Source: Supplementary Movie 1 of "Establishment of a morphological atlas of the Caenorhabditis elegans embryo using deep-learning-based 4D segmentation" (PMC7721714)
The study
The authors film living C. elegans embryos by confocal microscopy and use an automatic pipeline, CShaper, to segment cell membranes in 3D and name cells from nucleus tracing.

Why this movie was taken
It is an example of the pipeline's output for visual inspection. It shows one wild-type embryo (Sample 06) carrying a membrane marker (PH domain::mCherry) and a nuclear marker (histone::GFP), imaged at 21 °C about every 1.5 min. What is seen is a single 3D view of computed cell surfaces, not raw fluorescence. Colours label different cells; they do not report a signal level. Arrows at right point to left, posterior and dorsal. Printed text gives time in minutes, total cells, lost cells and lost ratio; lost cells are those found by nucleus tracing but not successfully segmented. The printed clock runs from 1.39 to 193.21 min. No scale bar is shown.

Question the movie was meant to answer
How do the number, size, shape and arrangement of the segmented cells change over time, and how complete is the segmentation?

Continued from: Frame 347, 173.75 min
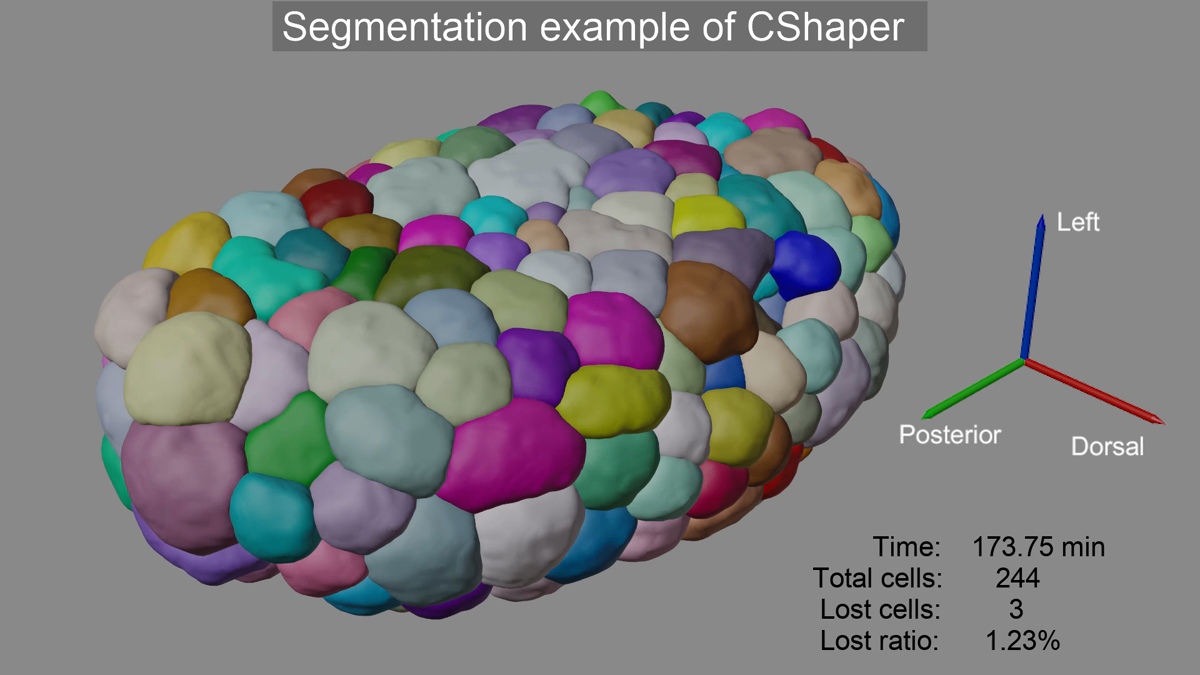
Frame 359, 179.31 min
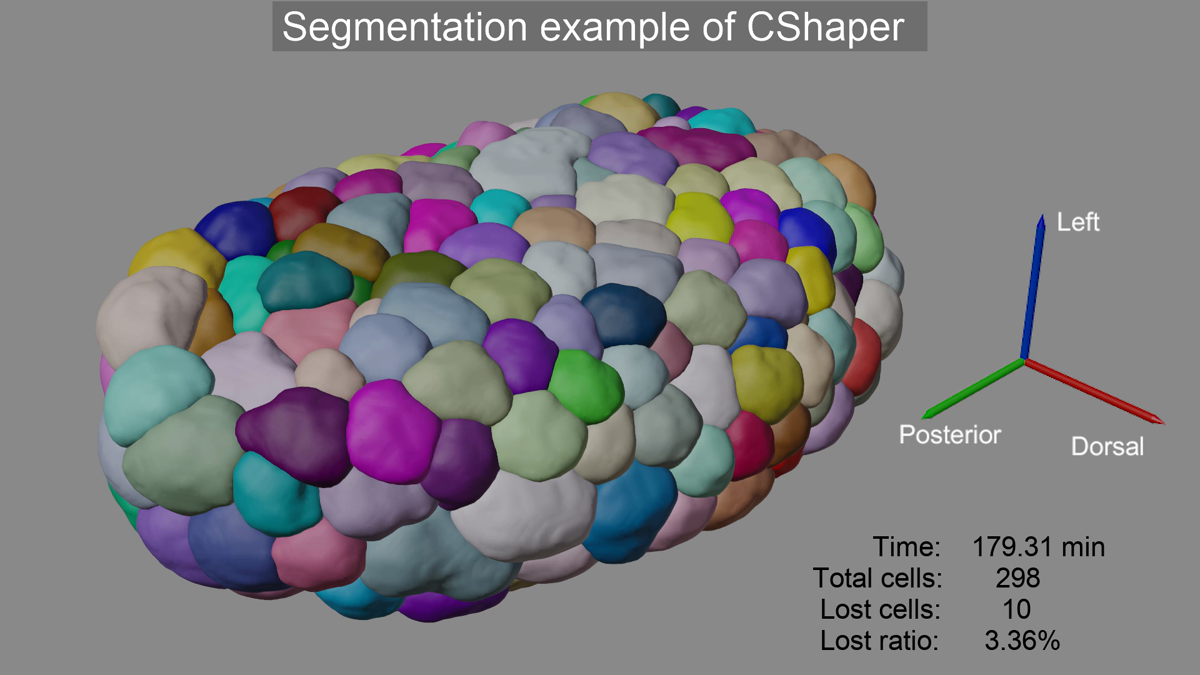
The AB lineage is probably passing the peak of its cleavage round: additions rise from 12 to 19 per frame, then fall to 14 and 9, taking the embryo to 298 cells. If nearly all are AB, about three quarters of 128 cells have divided. Even the peak is only about 15% of them per frame, against about 27% last round, supporting growing asynchrony.

A dorsal cell rounds from an oblong by 176.53 min and is replaced by daughters by 177.92, as expected of mitotic rounding. Two posterior cells elongate or pinch at 175.14 and are replaced by 176.53; one of them was born from C near 128 min, so C also contributes and the AB share is slightly lower. A large dorsal cell, still whole then, is two-lobed at 177.92 and two cells by 179.31.

Another dividing dorsal cell briefly leaves a hollow, filled by a probable daughter at 177.92; a neighbour vanishes and returns with the same hue. At 179.31 a full-sized posterior cell appears over a recessed neighbour, with the hue and place of the cell that vanished at 161.24. It may be that cell recovered, though hues repeat. Such gaps favour missed segmentation over ingression. Lost cells peak at 11 (3.8%), plausibly because small or newly divided cells are harder to separate.

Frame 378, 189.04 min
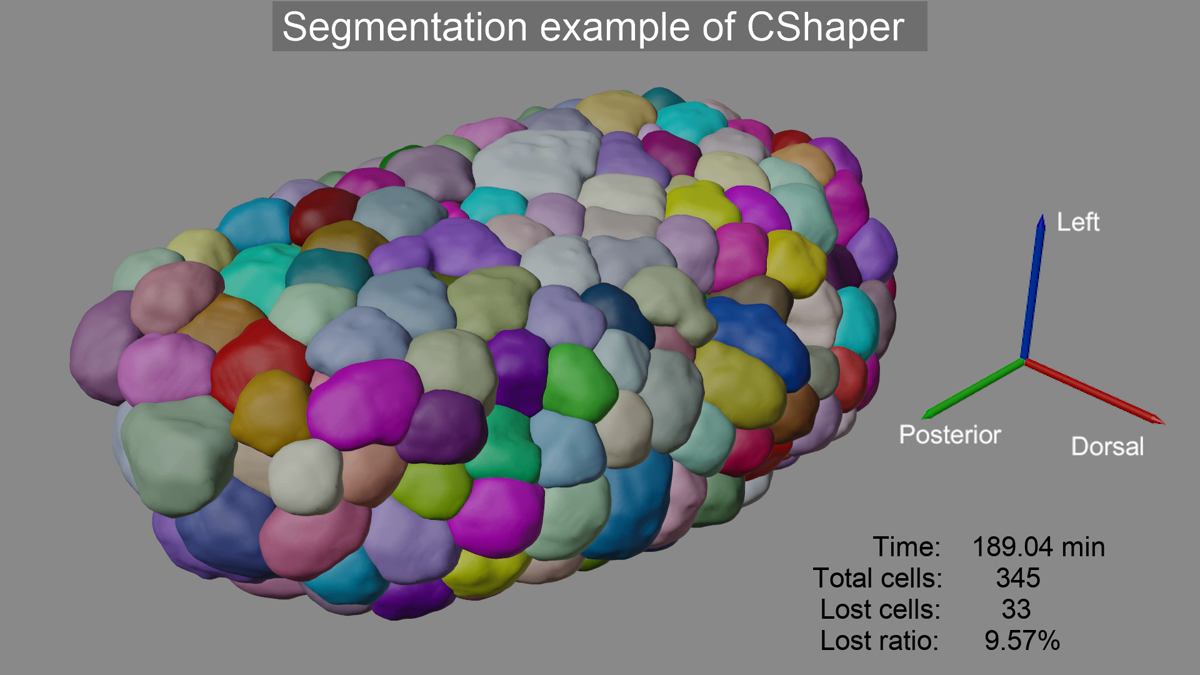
The AB round fades and a second, smaller wave of divisions follows, probably including slower lineages such as C and MS. Additions fall from 11 to 3–4 per frame between 183.48 and 186.26 min, then rebound to 10 at 187.65 and 7 at 189.04. Doubling 128 AB cells from the expected 202-cell baseline would give 330, so 345 implies at least 15 other divisions if that baseline holds.

The visible new divisions cluster posteriorly: a cell at the posterior end and a posterior-dorsal one are replaced by daughters by 187.65. A large neighbour is rounded at 184.87, dumbbell-shaped at 187.65 and two cells by 189.04, lying roughly along the left–right axis. This is the full-sized cell that appeared at 179.31. If it is the AB-derived cell born near 135 min and lost from view at 161, its cycle was about 54 min, among the longest here; its lineage remains uncertain because hues repeat.

Lost cells rise from 10 to 33 (9.57%), far faster than total number. One dorsal cell is absent at 187.65, exposing a deeper cell, then returns with the same identity. Smaller, crowded cells are probably harder to separate, so gaps are now weak evidence for ingression.

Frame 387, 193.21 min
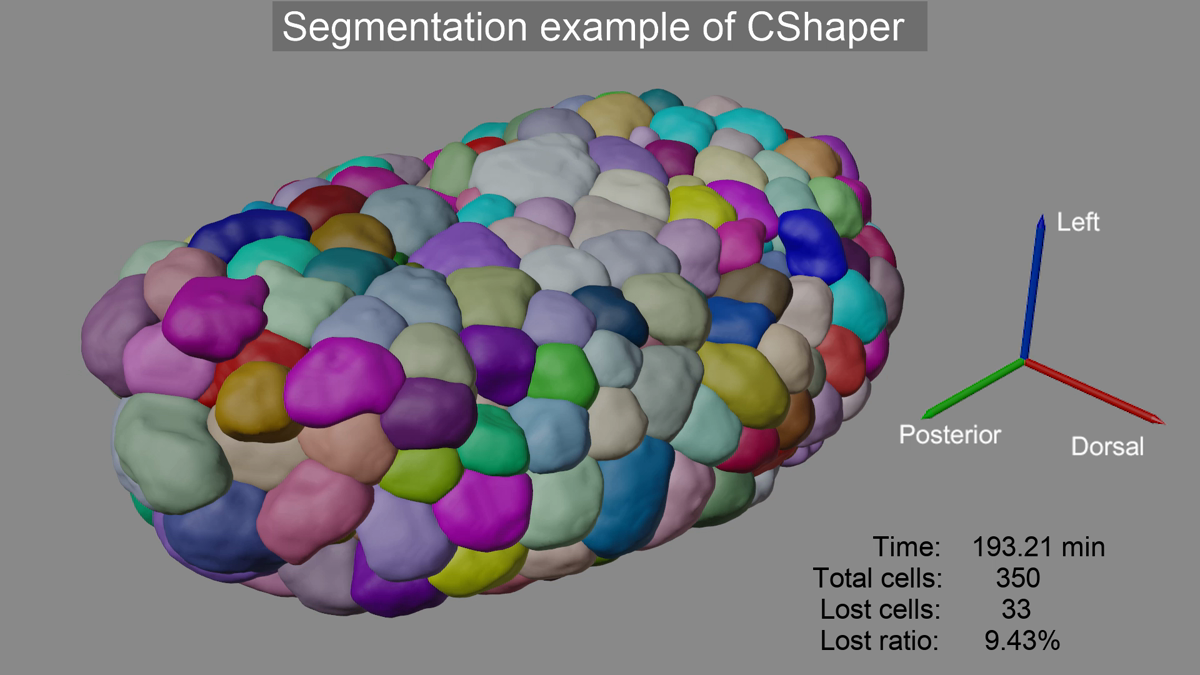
The embryo ends the movie near a plateau between cleavage rounds: it holds at 345 cells, then reaches 347 and 350, so the AB and posterior division waves are probably almost spent. If the 202-cell baseline holds, a doubled AB lineage leaves about 20 divisions for slower lineages, likely including C. In other work, the roughly 350-cell stage comes late in gastrulation, before the epidermis encloses the embryo.

Two neighbouring posterior-dorsal cells, undivided since about 175 and 179 min, are absent from the surface at 190.43 and 191.82, exposing deeper cells, then return side by side with the same identities. One of them was also missed at 187.65. These are segmentation gaps in interphase cells, not ingression or death. The daughters formed at 189.04 stay visible beside the gap with separate identities through 191.82, which supports a completed division; one of them is missing at 193.21 and cannot be called ingressed.

About 317 of 350 traced cells are segmented, with losses steady at 31–33. Failures have stopped rising as divisions slow, suggesting a link to mitosis, but they do not fall and they strike undivided cells, so small size and crowding probably contribute.

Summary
The C. elegans embryo divides a fixed egg volume by lineage-timed cleavage inside its eggshell. Its overall outline barely changes as three traced cells at 1.39 min become 350 at 193.21. Division comes in waves that follow founder lineages; early names are inferred from position, timing and counts, and some later cells can be followed back to them by continuous identity. EMS and P2 divide by about 21 min, completing the probable founder set except D and P4, which appear by 46 min. Probable AB rounds finish near 15, 31, 46, 71 and 100 min. Slower ones run from about 125 to 135 and 168 to 187 min. MS, E and D divide largely between them, P4 at about 106 min, while C granddaughters lead the AB round of 92–100 min.

Cells round, pinch and separate, then broaden and repack. A probable E surface narrows and is covered between about 65 and 78 min; probable E daughters are exposed again from 79 and nearly covered by 96. This is consistent with gastrulation, in which other work finds apical myosin in E while MS cells extend over it [PMC3583717]. By the end, division slows near a plateau, before any visible epidermal enclosure.

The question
The movie answers this partly. Number is clear: 3, 28, 100, 190 and 350 cells at 1.39, 61.16, 119.54, 157.07 and 193.21 min. Exposed cells become much smaller and remain unequal; large smooth blastomeres in a four-cell diamond become a tightly packed mosaic. A single view without a scale bar gives no volumes and hides interior and right-ventral cells.

By the pipeline's own count, segmentation is complete through 125.10 min, loses two of 190 cells (1.05%) at 157.07, peaks at 33 (9.57%) at 189.04 and ends at 9.43%. That ratio records missing cells, not boundary accuracy. Accuracy clearly suffers late: from about 151 min patches of surface switch between neighbours from frame to frame, and cells vanish and return unchanged.

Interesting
First, probable AB cycles lengthen from about 15 to 43 min and the last rounds spread over many frames. In other work the lengthening lies in the interval between mitoses, not in mitosis itself [PMC4309120]. Longer S phase or diverging fates could cause it. I am confident of the slowing, moderately of its lineage. C slows too: one branch goes from about 32 to 50 min, its relative to about 36. Traced division times for each sublineage, with a replication reporter such as PCNA, would test this.

Second, the probable E cells and, later, small MS-derived flank cells lose their exposed surface as neighbours close over them. This could be active ingression or passive covering. I am moderately confident for E, less for flank cells, since one resurfaced, a larger neighbour was covered for one frame by a dividing cell, and late disappearances were often segmentation gaps. Nuclear depth, apical area and myosin imaging, plus local laser perturbation, would distinguish these.

Third, undivided dorsal cells exchange neighbours around 140 min, as two cells meet across an elongated one. The change builds over several frames, unlike the later boundary flicker. Junctional tension or pressure from nearby divisions could drive it. I am fairly sure of the surface change, unsure of its cause. 3D contact tracking, junction ablation and delaying a neighbour's division would test it.

